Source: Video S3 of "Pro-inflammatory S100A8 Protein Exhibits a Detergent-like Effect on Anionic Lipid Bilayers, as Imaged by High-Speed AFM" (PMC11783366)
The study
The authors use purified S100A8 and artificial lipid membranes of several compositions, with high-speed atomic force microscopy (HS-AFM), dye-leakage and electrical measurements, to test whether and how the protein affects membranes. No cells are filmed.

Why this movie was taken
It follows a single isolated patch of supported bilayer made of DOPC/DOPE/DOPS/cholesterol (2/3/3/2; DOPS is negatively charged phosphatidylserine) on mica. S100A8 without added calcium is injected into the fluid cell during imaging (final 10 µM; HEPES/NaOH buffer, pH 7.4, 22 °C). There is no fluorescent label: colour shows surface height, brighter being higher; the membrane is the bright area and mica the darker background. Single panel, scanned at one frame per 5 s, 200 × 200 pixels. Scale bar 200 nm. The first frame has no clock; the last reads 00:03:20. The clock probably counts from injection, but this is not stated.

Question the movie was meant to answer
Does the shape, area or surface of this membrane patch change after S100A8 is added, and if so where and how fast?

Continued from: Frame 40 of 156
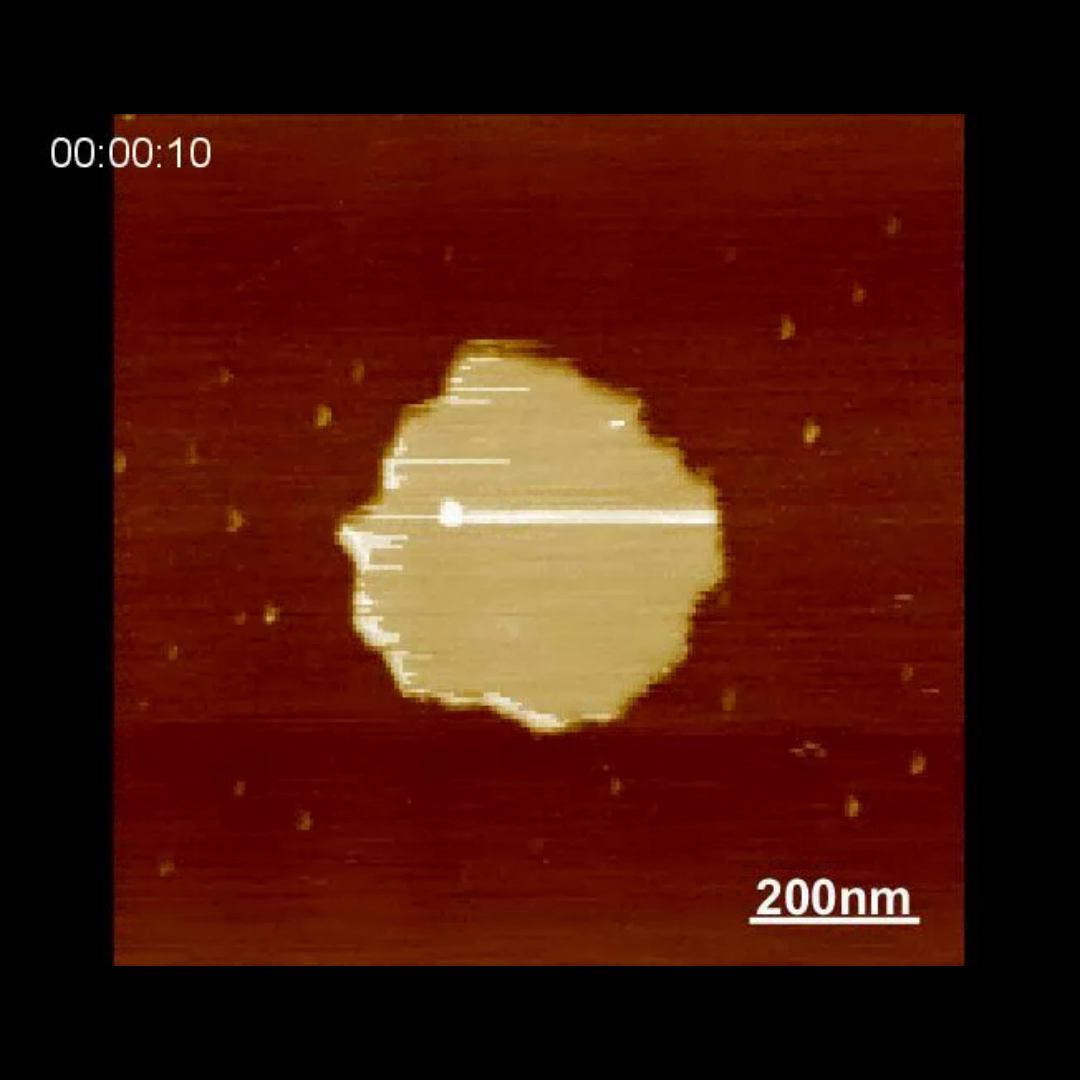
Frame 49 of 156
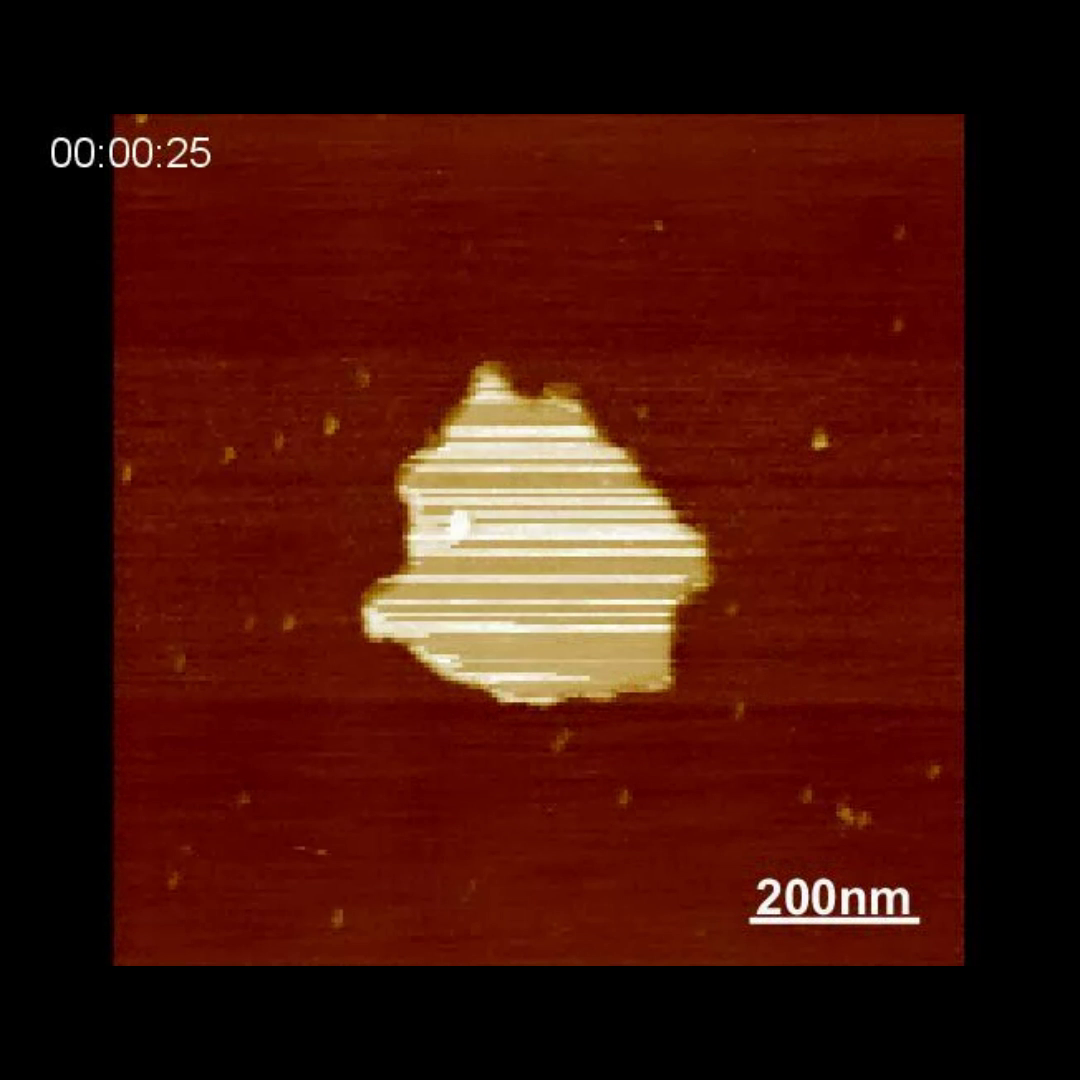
S100A8 is probably now stripping lipid from the patch's free edge. Over 15 s and three scans the membrane shrinks inward, from about 455 by 460 nm to 410 by 400 nm, losing roughly a quarter of its remaining area. The retreat continues scan after scan on an unbroken sheet, with no resolved hole, which fits attack on strained, exposed rim lipids; a membrane-active peptide erodes the boundaries of other supported patches in this way (PMC12735085). Loss is uneven: the left flank has retreated some 40 nm toward the still-anchored bump, and notches open beside blunt spurs. I earlier described spurs as holding near the old outline, but the first left spur is gone, so none is clearly protected.

Little lipid collects on the mica, apart from a speck at the former lower rim, so it probably leaves as small protein-lipid complexes. The tip may help: scanning before the clock caused no such erosion, but with blunter imaging, so that is only a partial control.

Line-by-line height jumps spread from about a tenth to some 40% of the membrane and stay confined to it, unlike the earlier baseline bands. Loosely bound protein or a softened bilayer sticking to the tip could cause them; they are not stable structures.

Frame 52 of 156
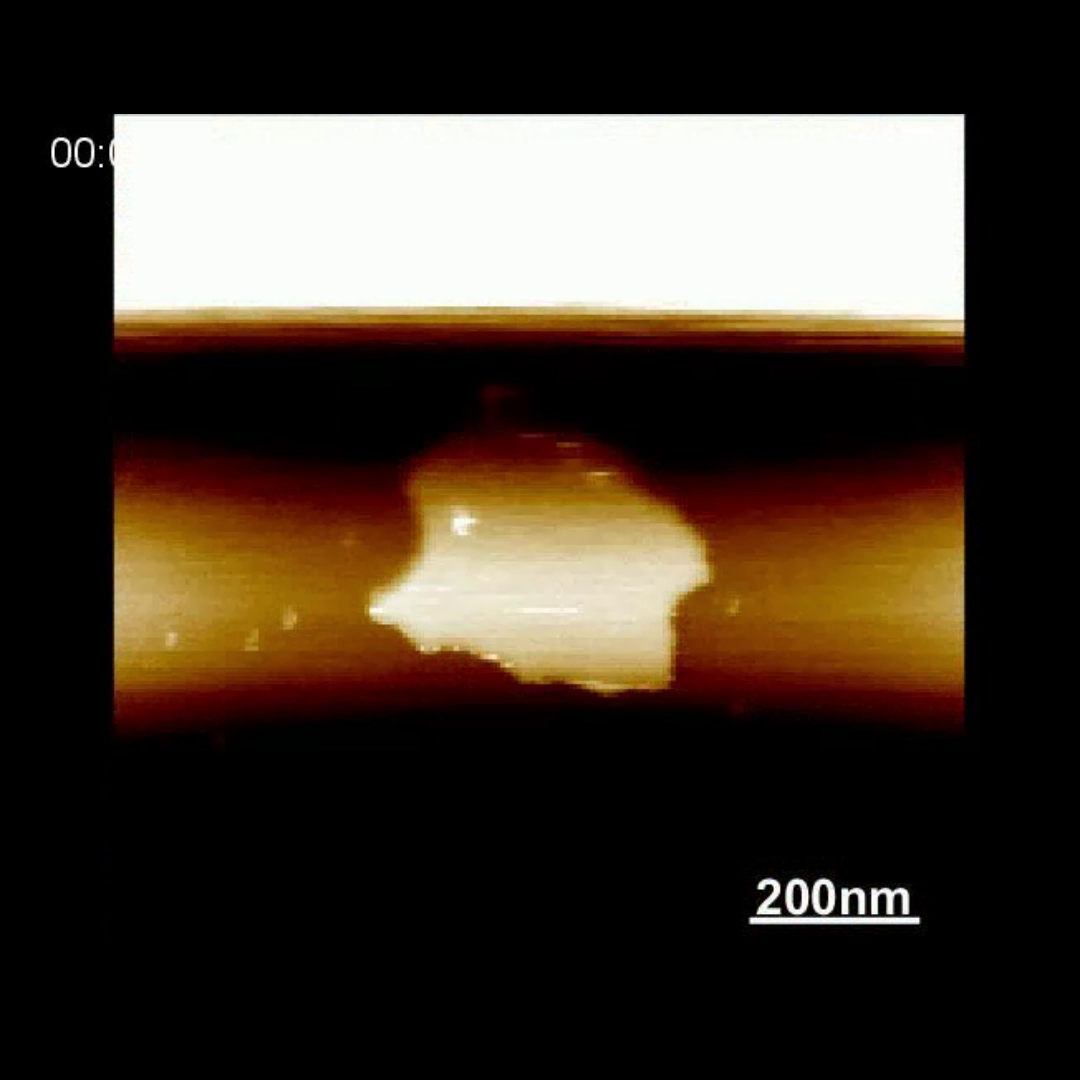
S100A8 is probably still stripping the free edge, and in this single scan of about 5 s the visible loss is mostly on one side. The lower-left rim retreats 30 to 45 nm into a scalloped bay, and the nearby left spur narrows to a point. The right tip and lower-right corner barely move. The closest mica particles used as references hold position, so this is lipid loss, not drift. Such uneven retreat suggests that local edge structure or pinning controls how easily lipids leave, though tip scraping could contribute. No hole appears in the readable interior, where the bump stays anchored.

The upper rim is unreadable because a severe baseline swing crosses membrane and mica alike, so the faint trace above the patch may be spur or isolated remnant. This swing drifts smoothly over many lines, unlike the line-by-line jolt when the clock began, so it says little about injection timing. The interior height jumps have nearly vanished, supporting transient tip interaction over stable protein structures.

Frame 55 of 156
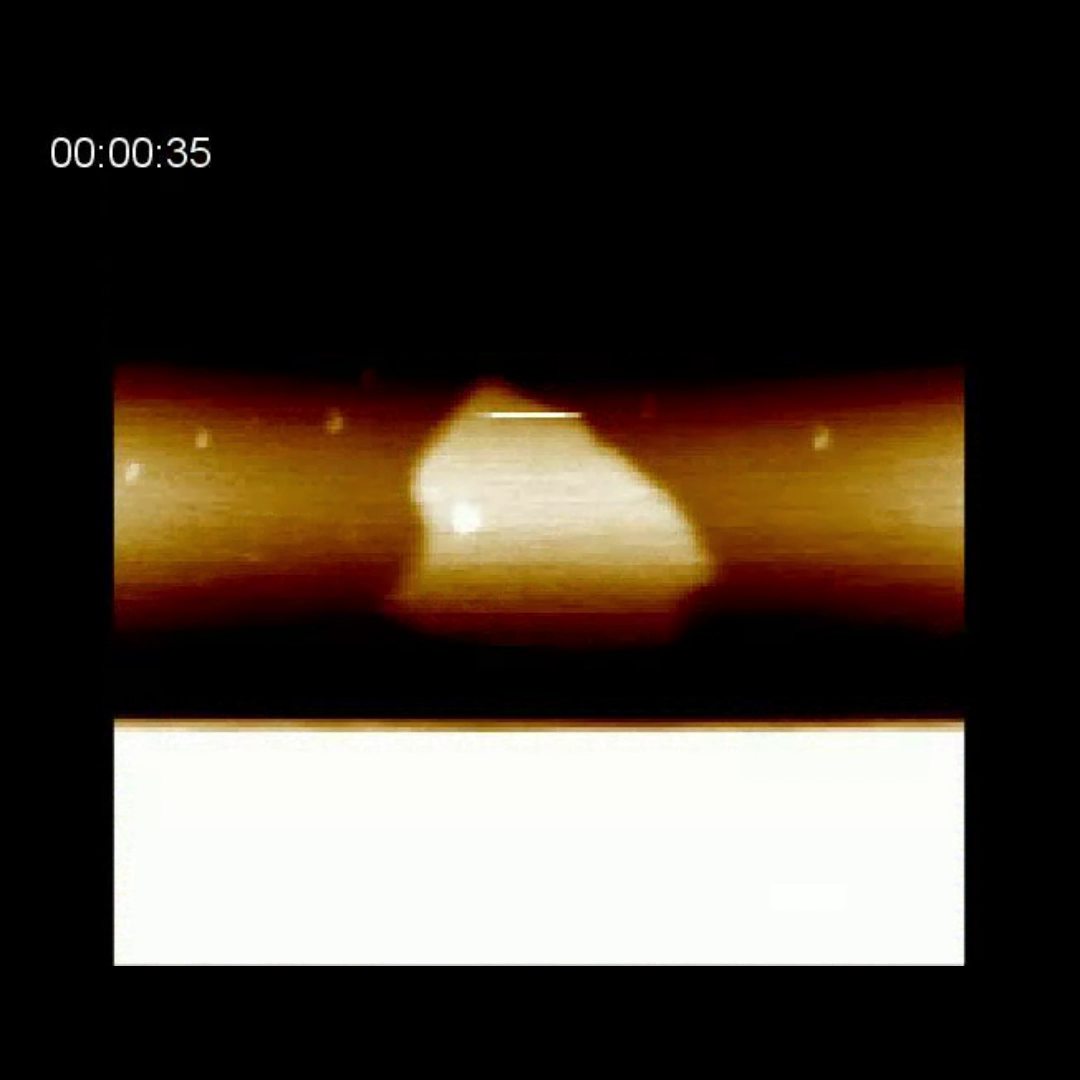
The membrane holds most of its readable rim during this single 5 s scan, so lipid loss, probably driven by S100A8, looks intermittent and local rather than a steady retreat all round. The right tip, the upper-right rim and the notch below the tip stay within about 10 nm of their earlier places relative to the interior bump, which is still anchored. The left spur is the exception: its upper shoulder seems cut back by some 20 to 30 nm. It lies where the height signal fades, so that loss is tentative.

The upper membrane, readable again, is a continuous sheet tapering to an apex, so the faint trace I called a spur or isolated remnant was probably this attached tip. Its smooth margin suggests the lipids remain fluid enough for line tension to round the edge between losses.

No interior hole is resolved. The lower rim, last seen retreating, is hidden by another baseline swing, so total area cannot be compared.

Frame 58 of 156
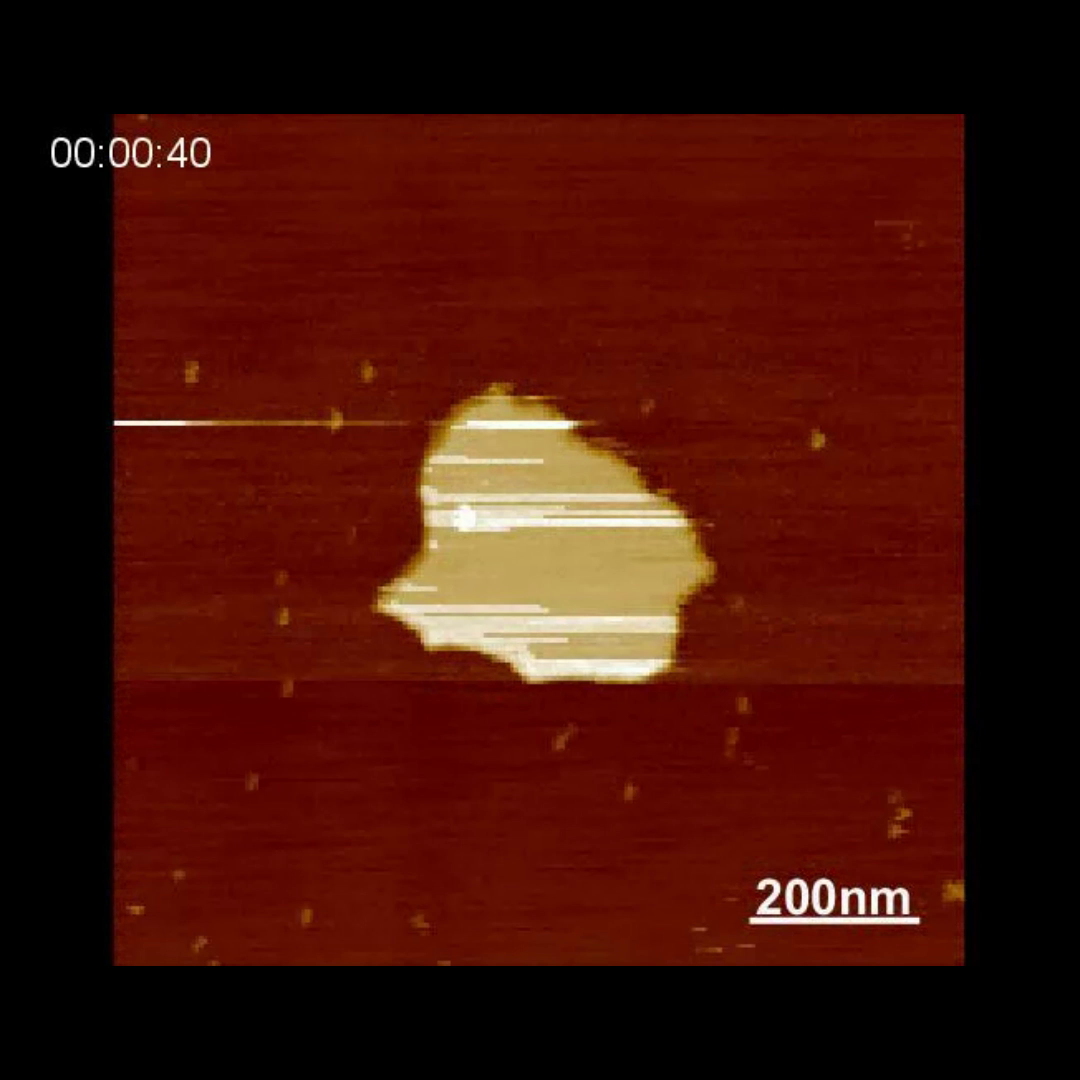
S100A8 is probably still removing lipid from the free edge, leaving the rest of the patch connected. With the whole outline readable again at 40 s, the membrane spans about 400 by 350 nm, against 410 by 400 nm at 25 s. The lower rim gives up the largest share of that loss, about two-fifths, and the left flank about a third, while the right side barely changes. The lower rim was hidden in the previous scan, so its loss cannot be assigned to this 5 s alone; in this step the left flank, right tip and anchored bump stay within about 10 nm.

The left spur remains a sharp point above a scalloped bay. Line tension should round such a point, so mica pinning or edge-bound protein may hold it. The upper-right rim is now ragged, weakening my reading of its smooth margin as rounding between losses. The straight lower rim runs along a scan line at a baseline step, so tip removal or a levelling effect may contribute.

Height jumps between two levels return over about a third of the membrane at new positions, again favouring transient tip contact over stable protein layers. No interior hole is resolved.

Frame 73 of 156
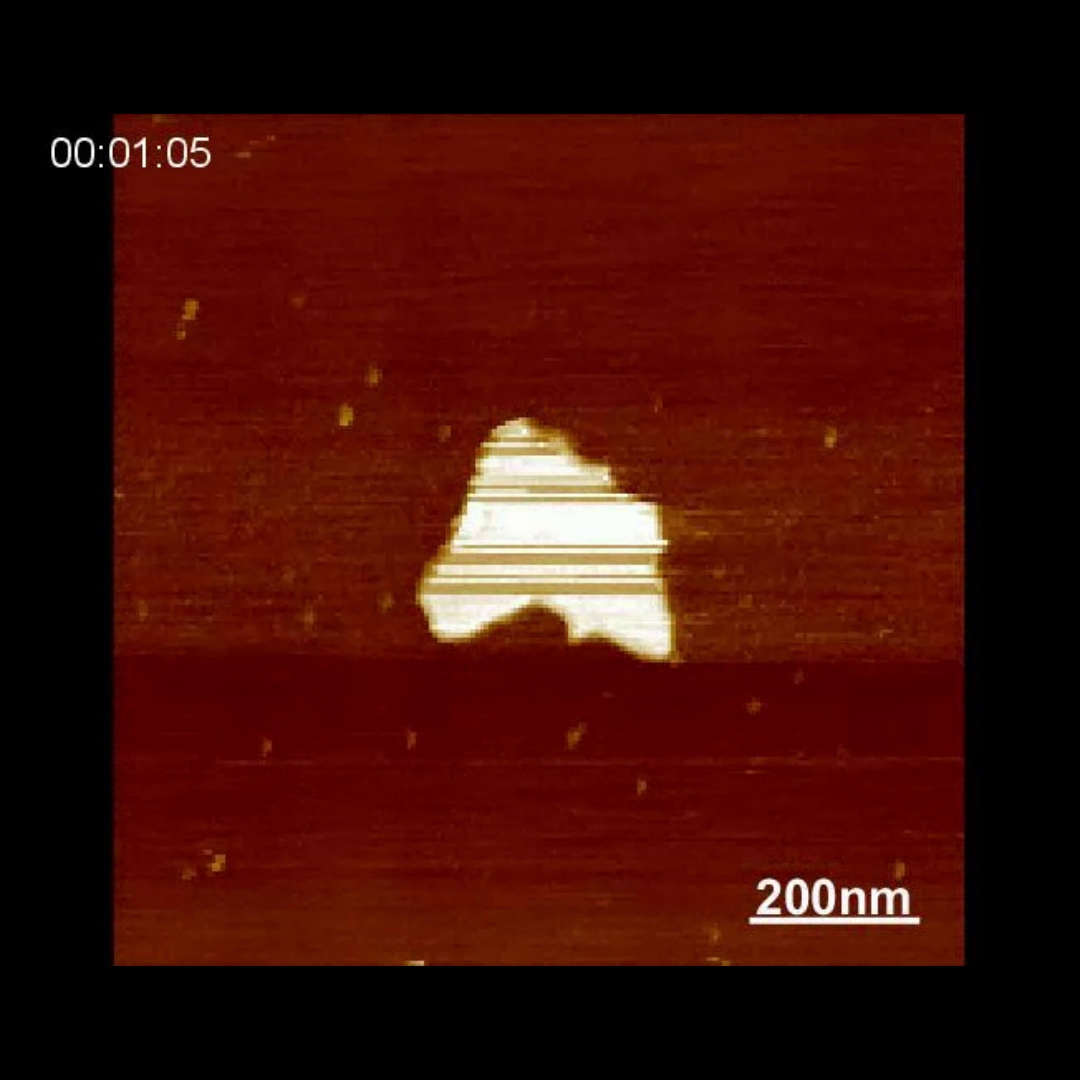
S100A8 is probably still dismantling the patch from its free edge, and the site of fastest loss shifts around the rim. In 25 s the membrane shrinks from about 400 by 350 nm to 305 by 290 nm, losing roughly 40% of its area. The right tip goes first, within about 5 s, as a notch opens on the upper-right flank. The left flank then retreats to the anchored bump, now barely distinguishable at the rim, while the lower bay deepens. The sharp left spur outlasts most of this but ends blunted, so any edge stabilisation was temporary; the lower-right corner holds best.

No interior hole is resolved and little lipid stays on the mica, again consistent with release into solution. The baseline step follows the shrinking lower rim, so my earlier worry about tip removal there now looks more like a levelling effect. The higher level covers more membrane, but its scan-line boundaries still prevent reading it as bound protein.

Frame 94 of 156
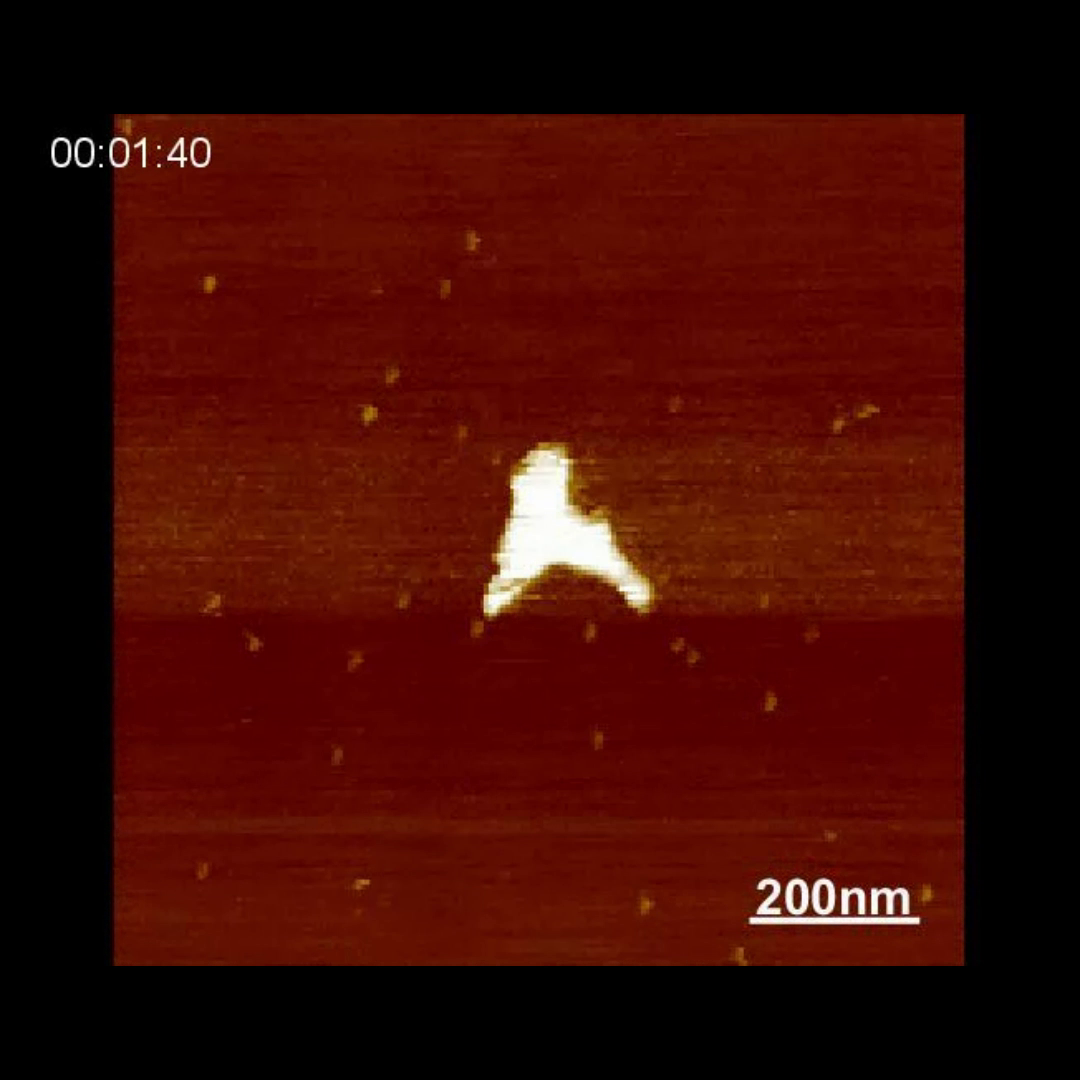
S100A8 is probably now consuming the patch mainly through edge loss. In 35 s the membrane shrinks from about 305 by 290 nm to 200 by 205 nm, losing roughly two-thirds of its area. Averaged around the rim the edge retreats about 1 nm per second, close to the previous pace, and more than 2 on the fastest flank; as the patch shrinks, more of its lipid lies near an edge, so the fractional loss stays high.

The lower bay deepens into an arch, the right flank recedes most, and the left lobe thins to a spur, leaving a narrow apex on two arms. Lipid that relaxed quickly under line tension would pull these arms in, so pinning or edge-bound protein probably slows rounding. The lower-right corner, which I said held best, has now retreated some 70 to 80 nm.

The vacated mica now carries about nine low specks, some three times as densely as the surroundings, perhaps residual lipid or uncovered pinning sites, but far too little to account for the loss. The higher scan level has spread over nearly the whole remnant, from about 70% of it to over 95%. A softened, tip-adhering or protein-loaded bilayer could stand taller, though a lasting change in the tip would look the same. No separate interior hole is resolved.

